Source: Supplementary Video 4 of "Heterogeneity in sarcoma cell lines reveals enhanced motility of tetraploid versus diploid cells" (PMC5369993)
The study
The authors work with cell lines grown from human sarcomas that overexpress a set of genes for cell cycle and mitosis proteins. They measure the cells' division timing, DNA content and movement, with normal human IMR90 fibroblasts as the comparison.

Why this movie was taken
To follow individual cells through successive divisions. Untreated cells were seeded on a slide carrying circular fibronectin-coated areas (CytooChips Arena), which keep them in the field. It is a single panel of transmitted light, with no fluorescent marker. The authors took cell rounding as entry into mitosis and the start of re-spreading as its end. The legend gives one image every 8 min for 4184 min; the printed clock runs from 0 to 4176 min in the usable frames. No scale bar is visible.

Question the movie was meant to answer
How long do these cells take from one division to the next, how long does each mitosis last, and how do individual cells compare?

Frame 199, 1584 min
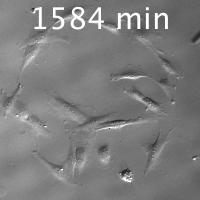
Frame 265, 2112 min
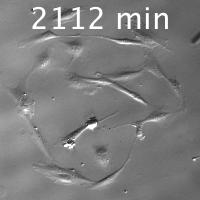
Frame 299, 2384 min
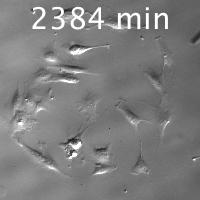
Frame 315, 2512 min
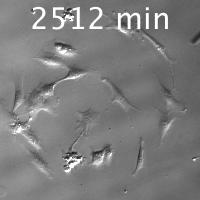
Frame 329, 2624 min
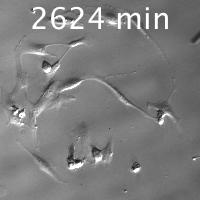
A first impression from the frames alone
A roughly six-hour mitosis and two one-hour mitoses occur at the same time in one arena. Frames: the left-hand cell is round from about 1672 min and flattens only from about 2072 min. Two lower-right cells round at 1704 and 1784 min and have spreading daughters within 60–80 min. All three share medium, temperature and light history, so stress building up over time cannot by itself explain the long mitosis. Inference: the difference is local (left-side contacts or adhesion) or intrinsic to the cell, such as a chromosome alignment problem holding the spindle checkpoint. Other long roundings (lower left 2816–3000, upper left 2712–2992, left 3088–3584 min) also lie mainly on the left, so position or lineage deserves testing.

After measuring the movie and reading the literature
Neighbouring sarcoma cells divide at very different speeds
In one dish of sarcoma cells, one cell stayed round for about six hours before splitting while two others finished dividing in little over an hour, a spread of mitosis times the authors already plot and attribute to genetic differences between cells.

What cannot be settled comes first. The movie has no DNA or spindle label, lineages are lost in crowding, and there is one arena. The cause of the long mitosis is therefore inferred. One measurement also runs against a purely intrinsic reading: among 14 divisions timed by eye, later ones last longer (rho=0.56, p=0.038).

The observation itself is real for 3 of 3 named cells. The left cell draws in at about 1660 min, is a sphere by 1688, pinches into two lobes at 2016-2032 and spreads from about 2060. Its contrast trace stays at the round-cell level for 384 min, and about 330 min precede cleavage. Meanwhile two lower-right cells round, cleave and spread in about 80 and 65 min. No frames are duplicated.

The interpretation is partly supported. Because long and short mitoses overlap, elapsed time alone cannot explain the long one, but it may contribute. The left-side idea is neither shown nor excluded: medians are 128 min (n=9 left) and 80 (n=5 right), p=0.35; all 3 mitoses of 300 min or more are left, p=0.26; the trend with x has p=0.074. Cells also crowd left later, from 45% to 70% of textured area, so side and time are confounded. Against a dominant local effect, two pairs of nearby cells differ about threefold: about 120 and 390 min, and 128 and about 450 min. Both pairs were chosen by eye.

One caution: a fast cell had rounded and blebbed at 1584-1624 min and re-flattened, apparently undivided, before its true division. Rounding alone can overcount mitoses.

The paper already contains the finding. It reports 24-432 min in MFH152 and 16-368 in MFH137 from the arena movies, measured from rounding to spreading; Fig. 2B plots each mitosis. The authors attribute the dispersion to aneuploid subpopulations. Clones of both lines reach only about 210-240 min, and Fig. 5A shows an MFH152 mitosis with a many-poled spindle. Prolonged multipolar metaphase is known in other transformed cells (PMC2289843).

No confirmed repeat was obtained in the two other movies opened: in one, the persistent round body never visibly divided; in the other, durations were not measured.

The best reading is an ordinary example from a published distribution, mainly cell-to-cell differences (about 65%), with a spindle or chromosome delay plausible but unseen. Only the overlap in time of long and short mitoses is left unreported, and that is minor.

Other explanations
1. Position or local contacts (about 15%). For: 3 of 3 mitoses of 300 min or more lie left; rho=-0.49. Against: p=0.35, 0.26 and 0.074, cells crowd left late, short left mitoses exist (3 of 9 at or under 72 min), nearby pairs differ. Not excluded at n=14.
2. Stress or light dose growing with time (about 15% as main cause, possibly acting with intrinsic damage). For: durations rise with start time, p=0.038, one of several tests, uncorrected. Against as sole cause: simultaneous short and long mitoses.
3. Not mitosis (under 5% for the left cell, which cleaves and re-spreads). Real for some other roundings.
4. Slow re-spreading only: rejected, since about 330 min precede cleavage.
5. Lineage: not testable.

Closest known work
PMC5369993 (opened): same cells, assay, duration range and intrinsic explanation. Left as new: only the pointing out that long and short mitoses overlap in one arena.
PMC2289843 (opened): prolonged metaphase in multipolar divisions of transformed human cells; same kind of cause, other lines, labelled chromosomes.
PMC2719800 (search abstract only): transient multipolar spindles in CIN cells. PMC10104879, PMC4696517 (search abstracts only): mitotic adhesion and confinement.

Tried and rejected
Automatic tracking of all roundings: recovers the target (384 min) but merges neighbours and debris (tracks up to 1088 min), so not used for statistics. Left/right test: not significant, direction favours the left. Time test: nominally positive, confounded with position and uncorrected. Lineage back-tracking and daughters' fate: identity lost. Frame duplication: none. Two central round cells at overlapping times: no clear outcome, not counted.

